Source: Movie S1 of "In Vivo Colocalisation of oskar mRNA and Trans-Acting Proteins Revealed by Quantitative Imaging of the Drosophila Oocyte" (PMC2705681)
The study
The authors inject molecular beacons, hairpin probes that fluoresce when they hybridise to their target, into living Drosophila egg chambers. They film native oskar mRNA, which is made in nurse cell nuclei and is needed at the posterior of the oocyte, and test how proteins such as Staufen and Hrp48 relate to its transport.

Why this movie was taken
It is part of the basic description of oskar mRNA dynamics in wild type. A stage 8 egg chamber was injected with beacons in the cytoplasm of one nurse cell; the view includes the nucleus of a neighbouring nurse cell, connected to it by a ring canal. Single greyscale panel, spinning-disk confocal, 40x objective; brightness is beacon fluorescence (TMR or Cy5, not stated which). Unbound probe may add background. The printed clock is in seconds and reads 1785 sec in the last frame; frame interval and scale are not stated. The first frame carries a title label. Red arrowheads added at 440 sec mark some particles.

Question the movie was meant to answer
Where is the oskar signal in the nurse cell nucleus and cytoplasm, what form does it take, and how does it move over time?

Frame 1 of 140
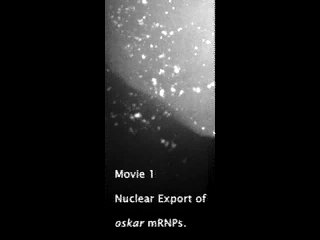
In the Drosophila egg chamber, the polyploid nurse cells transcribe oskar and package it with proteins into mRNPs. Other work shows that these leave the nucleus, gather around the nuclear envelope and travel by dynein through ring canals into the oocyte (PMC5286366), where kinesin-dependent transport and anchoring place them at the posterior. There, oskar protein directs assembly of the germ plasm. The beacons unfold and fluoresce on native oskar mRNA, so this experiment probes the first steps, nuclear exit and movement into the cytoplasm, without a transgenic tag.

At the start, oskar is already in discrete particles on both sides of a smooth boundary between two cells. The hazy, brighter compartment is most likely the cytoplasm of the injected nurse cell, still full of free probe, and the darker one its neighbour, whose nucleus does not yet stand out because little beacon has reached it. In the injected cell, many puncta of unequal brightness are scattered, the largest perhaps holding several transcripts or clustered mRNPs. In the neighbour, fewer and mostly fainter particles lie near the shared boundary and thin out with distance. Beacon arriving from the injected side would give that gradient by itself, so it need not mean that oskar is sparser deeper in the neighbour. Direction of movement cannot yet be judged.

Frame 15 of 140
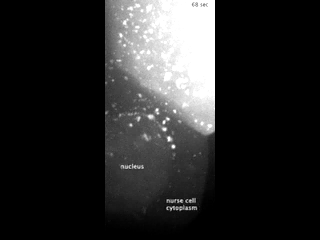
Oskar mRNPs are gathered at the rim of the neighbouring nurse cell's nucleus, where RNA leaving through the pores would first meet the cytoplasm. By 68 s, bright puncta and a fine beaded line trace the part of the curved nuclear edge facing the injected cell, and a fainter V-shaped cluster lies inside the outline. Fewer particles lie elsewhere inside the outline or in the rest of the cytoplasm. In fixed nurse cells too, oskar is enriched around the nuclear envelope (PMC5286366).

The nucleus has become visible because its haze is now about one and a half times as bright as its own cytoplasm. Since the start, both compartments of this cell have brightened two- to threefold while unsaturated parts of the injected cell gained only about a third, so display scaling alone is an unlikely cause. Beacon is probably spreading in through the ring canal, entering the nucleus and collecting there. The particles rearrange between 34 and 68 s, but are too sparsely sampled to follow individually: the rim could hold mRNPs awaiting export, or ones just released and retained in perinuclear cytoplasm. Export itself is not yet shown.

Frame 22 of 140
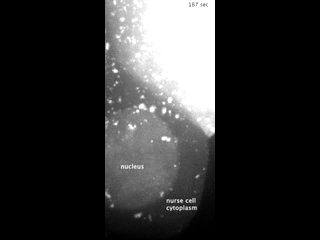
The nurse cell nucleus is filling with beacon: between 68 and 187 s its haze rises from about 1.5 to 1.8 times that of its own cytoplasm and its edge sharpens. Beacons are probably entering through the pores and being retained; in cultured cells, injected oligonucleotides move from cytoplasm to nucleus within minutes and bind there (PMC6344898), and unbound beacons give false signal mainly in nuclei (PMC5431543). This diffuse signal may therefore be mostly unbound probe.

Inside the nuclear outline, a V-shaped cluster keeps its form and brightens overall, apart from a brief dimming at 153 s. It does not hold its place: by 187 s it has shifted by nearly a fifth of a nuclear diameter, with a small satellite particle moving the same way, while the cell's outer edge and the far side of the nucleus stay put. Shared movement would suit attachment to a slowly turning nucleus, though whether the V marks active oskar genes is a guess.

The mRNPs around it behave differently. The beaded line breaks up, while large particles stay at the rim facing the injected cell and others shift in the cytoplasm beyond. A bright particle appears within the nuclear outline by 136 s and wanders. A doublet lies there nearer the edge by 187 s, perhaps this particle joined by another. It could be intranuclear or in cytoplasm over the nucleus, so export remains unproven.

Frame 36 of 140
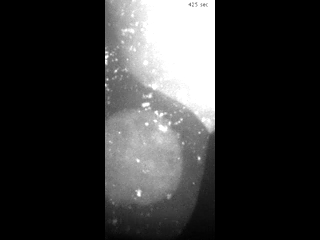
An oskar particle crosses the nuclear outline into the cytoplasm, the clearest outward movement so far. The bright doublet lies about a tenth of a nuclear diameter inside the edge at 187 s, sits on the edge in the same two-lobed form at 204 s, and a single, dimmer particle lies about as far outside at 221 s. A particle of this kind stays in that cytoplasm until 255 s. This is what export would look like, but the 17 s steps leave identity uncertain, so large a particle should not fit a pore whole, and it could have passed over the curved nucleus.

The V-shaped cluster does not share that exit movement. It jumps between 221 and 238 s and then drifts toward the rim facing the injected cell, while the nuclear outline shifts little. A smaller particle keeps nearly constant spacing from it, and a second bright cluster at the far end of the nucleus, visible from 289 s, drifts the same way. Because both ends move in one direction, the nucleus is probably rolling about an axis in the image plane, carrying attached clusters, though flow in overlying cytoplasm could also do this.

By 391–425 s the V sits just inside the edge, with a string of particles running from it into the cytoplasm. They could be released mRNPs, but none is traced across the envelope. Nuclear haze keeps rising, consistent with continued beacon entry.

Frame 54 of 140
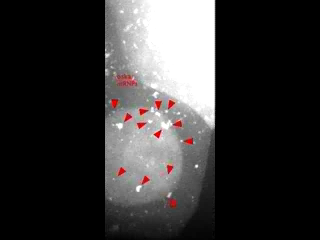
The nurse cell holds oskar mRNPs in the nuclear area, at its rim and in nearby cytoplasm at the same time, which is the pattern the authors' arrowheads now mark. Only two imaging steps of biology pass, about 34 s from 425 s to the paused image; the particles then stay fixed because the movie is stopped for labelling, so that stillness says nothing about tethering.

In those two steps the large V-shaped cluster stays just inside the rim facing the injected cell but gains lobes, while the cluster at the far end of the nucleus becomes a compact crescent. Smaller mRNPs rearrange more, both at the rim and in the cytoplasm between the nucleus and the injected cell. A bright cluster also appears inside the nuclear outline within one step, at 442 s, where there was no comparable signal before; it probably moved into focus, since new transcription would hardly build it so quickly. Merging, turning or focus shift could explain the reshaped clusters. The arrowheads identify particles, but no crossing of the envelope is seen in this interval.

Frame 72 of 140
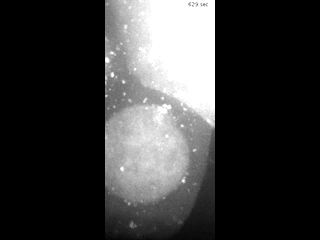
The nucleus is turning, and the largest oskar mRNP cluster is carried along its rim facing the injected cell. The cluster slides about 15° around the envelope, mostly by 493 s, flattens along the edge and straddles it by 629 s, with its outer lobes over the cytoplasm. A particle on the opposite side of the rim slides about as far in the same rotational sense, though more gradually. Export of the cluster is a tempting reading, but something this size could not pass intact through a pore. Individual mRNPs may be collecting outside, or the whole cluster may lie on the cytoplasmic face of the curved envelope. The diffuse glow just inside it could be dispersed oskar RNA or out-of-focus light from the cluster.

Within the outline, a small particle near the middle of the nucleus and the crescent-shaped cluster shift by the same distance and direction between 476 and 527 s, as passengers on one rolling body would. The crescent is then lost, probably by leaving focus. The small particle continues toward the rim facing the injected cell until 561 s; a bilobed, brighter cluster lies on the line of its path at 578 s and is gone by 595 s, so arrival at the envelope is not shown. Nuclear haze and the surrounding cytoplasm now brighten together, the nucleus staying near 1.9 times its cytoplasm, so its relative enrichment has nearly levelled off.

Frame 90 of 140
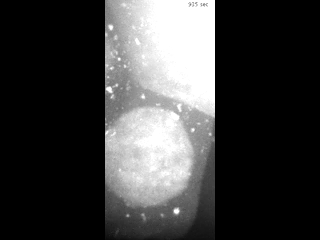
The large oskar cluster at the nuclear rim resolves into two populations. Its outer lobes separate into the cytoplasm by 680 s but stay close to the envelope, while the inner part remains on it. Until about 816 s that inner part hardly moves along the rim, and a particle on the opposite side also nearly holds its place until 748 s, after which it cannot be followed. From 833 to 935 s the inner part slides about 8° around the rim with the diffuse patch beneath it, and the mottled pattern inside the nucleus rotates the same way. The nucleus is therefore probably turning back, opposite to its earlier sense, and the inner part moves as if attached to it.

A small mRNP beside the envelope shows perinuclear retention rather than release: from 867 to 935 s it stays just outside the rim, stepping slightly farther out only in the last frame. Where it came from is unclear, because several similar particles move along this edge earlier, and passage through a pore is not seen here.

The nuclear haze brightens and becomes patchy, probably beacon distributing unevenly among chromatin and nucleoli. The bright spot within the outline fades by 935 s, through either defocus or loss. Elsewhere, cytoplasmic mRNPs keep rearranging, and a large one appears beyond the nucleus by 850 s.

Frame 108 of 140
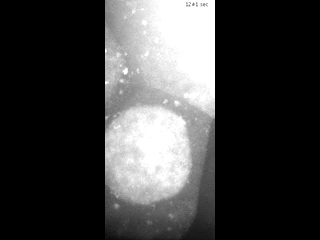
The nurse cell keeps taking up beacon in both nucleus and cytoplasm while oskar mRNPs move around the nucleus without a clear outward stream. From 935 to 1241 s the haze reaches the display's ceiling over as much as a third of the nucleus, so further enrichment there cannot be read; dark patches are probably beacon-poor chromatin or nucleoli. The nucleus goes on turning slowly until about 1037 s, judged by the patches, and the inner part of the large cluster slides with it and then stays in place, supporting attachment to the envelope. Its outer lobes linger in the gap facing the injected cell and drift back toward a second particle moving along the nuclear surface. Another particle keeps its place just inside the outline from about 1020 s.

MRNPs can stay beside the envelope for minutes: the small one just outside the rim is back against it by 969 s, keeps station until about 1054 s and then is no longer distinct. The large mRNP beyond the nucleus approaches the rim, elongates by 1088 s, touches the edge at 1122 s and is then lost, perhaps out of focus.

In what may be a third nurse cell, a rounded haze grows clearer, bordered by shifting particles. It is probably another nucleus collecting beacon, or one entering focus.

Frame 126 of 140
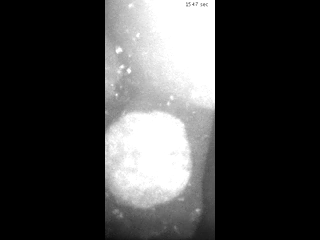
The nurse cell keeps accumulating beacon, seen in the cytoplasm and in the dimmer parts of the nucleus, while oskar mRNPs shuffle locally with no net outward stream. About half the nucleus is at the display's ceiling by 1377 s and three fifths by 1547 s, so the particle just inside the outline is no longer seen and the rim cluster merges into the glow. That loss of contrast says nothing about whether the RNA left or was degraded. The beacon-poor patches keep roughly the same places, so the nucleus is not visibly turning now.

The envelope facing the injected cell draws back by several per cent of the nuclear diameter by about 1394 s and flattens, either through a small deformation or a shifted focal plane. Two mRNPs in that gap draw close together but do not follow it, so they are probably free in cytoplasm rather than attached to the envelope.

Near the third cell's probable nucleus, one bright mRNP makes only small excursions while its neighbours come and go. This fits local retention, perhaps by binding to cytoskeleton or membranes; directed transport toward a ring canal is not evident. A second, larger particle comes into view farther along the same nucleus at 1547 s, either from another depth or by a quick move of a neighbour.

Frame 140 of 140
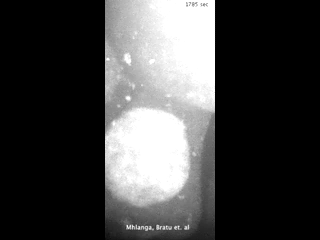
Oskar mRNPs now gather into a larger assembly beside the third cell's probable nucleus. The large particle that came into view there at 1547 s gains a bright neighbour at 1564 s; the two close in and form one lobed cluster by about 1632 s that stays together to the end. The lobes suggest loose association rather than complete fusion, though overlap in depth is possible. The mRNP that had been retained nearby is not part of it: it stays separate until 1632 s, then a particle, probably the same one, moves toward the injected cell until 1683 s and nearly stops. After about 1700 s the cluster drifts slowly toward the main nucleus, and this particle shifts a little the same way, so cytoplasmic flow or tissue movement is as likely as motor transport.

Smaller mRNPs between the two nuclei exchange places, and many fade. A bright one appears near the third nucleus at 1717 s, moves toward the main envelope by 1751 s and then stays beside it, so its route is through the cytoplasm and not out of the main nucleus.

The main nucleus bulges back toward the injected cell by 1632 s, so the earlier flattening was temporary. Nucleus and cytoplasm dim slightly together at 1564–1615 s, which points to a focus shift as part of the cause. Its saturated haze hides any RNA inside. The movie ends with oskar in discrete, mobile particles around the nuclei; passage through a pore or ring canal is not resolved.

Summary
Nurse cells transcribe oskar and package it into mRNPs, which other work shows leave the nucleus, gather around the envelope and pass by dynein through ring canals to the oocyte (PMC5286366). Beacons report these particles, plus an unbound background. By 68 s, oskar particles lay along the neighbouring cell's nuclear rim, within the nuclear outline and in the cytoplasm facing the injected cell. Between 187 and 221 s a bright doublet crossed the outline outward. From 221 s a large cluster moved to the rim facing the injected cell and straddled it by 629 s. Its outer lobes separated by 680 s, while its inner part stayed at the rim until at least 1241 s. Several clusters moved together as the nucleus apparently turned one way (about 459–629 s) and partly back (about 833–1037 s). Smaller mRNPs rearranged locally, with no net outward stream. Nuclear haze rose to near 1.9 times the cytoplasm by about 425 s, then both brightened together, probably through beacon entry and retention; about half the nucleus was saturated by 1377 s. By 1632 s, two cytoplasmic mRNPs had joined as a lobed cluster beside a probable third nucleus.

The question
The movie answers partly. Form is clearest: oskar appears as discrete particles of unequal size, some lobed, over diffuse haze that may be mostly free probe (frames 22 and 72). Location is good for the cytoplasm and nuclear rim; particles within the outline could be intranuclear or lie above or below the nucleus. By frames 108 and 140, haze hides most nuclear particles. Movement is local shifting, retention at the rim and motion shared with a turning nucleus. Frame 1's title says "Nuclear Export". The best candidate is the doublet, inside the edge at 187 s, on it at 204 s and outside at 221 s; the jump does not match the nucleus's own motion. It is not proof, because depth, identity between 17 s steps and pore passage are unresolved. The authors' companion 3D tracking (Movie S3) is described as showing several particles moving between nucleus and cytoplasm. Their Hrp48-mutant movie (Movie S9) also shows nuclei filling with haze where exit is reported missing, so haze itself does not report export. No ring-canal passage is seen here.

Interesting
1. The large cluster's inner part stays at the rim for at least 10 minutes above a diffuse patch, and rotates with the nuclear texture. It might mark an oskar gene near the envelope, or mRNPs held in perinuclear nuage. Retention is fairly certain, its cause unknown. Intron and exon FISH with lamin and Vasa markers would separate these.

2. Cytoplasmic mRNPs join into a lobed cluster that persists to the end. This could be reversible assembly of oskar particles before transport; overlap in depth remains possible, so confidence is moderate to low. Fast 3D tracking would test contact, and beacon sets in two dyes, injected into separate cells, would test whether the clusters mix transcripts.

3. Detectable mRNPs in the neighbour's cytoplasm fall by about half between frames 22 and 140, and those in the readable part of the injected cell fall further. Onward transport, dispersal or degradation could contribute, but bleaching, rising background and saturation may suffice. The decline is clear, a biological cause doubtful. Fixed-time smFISH counts with and without injection would test it.

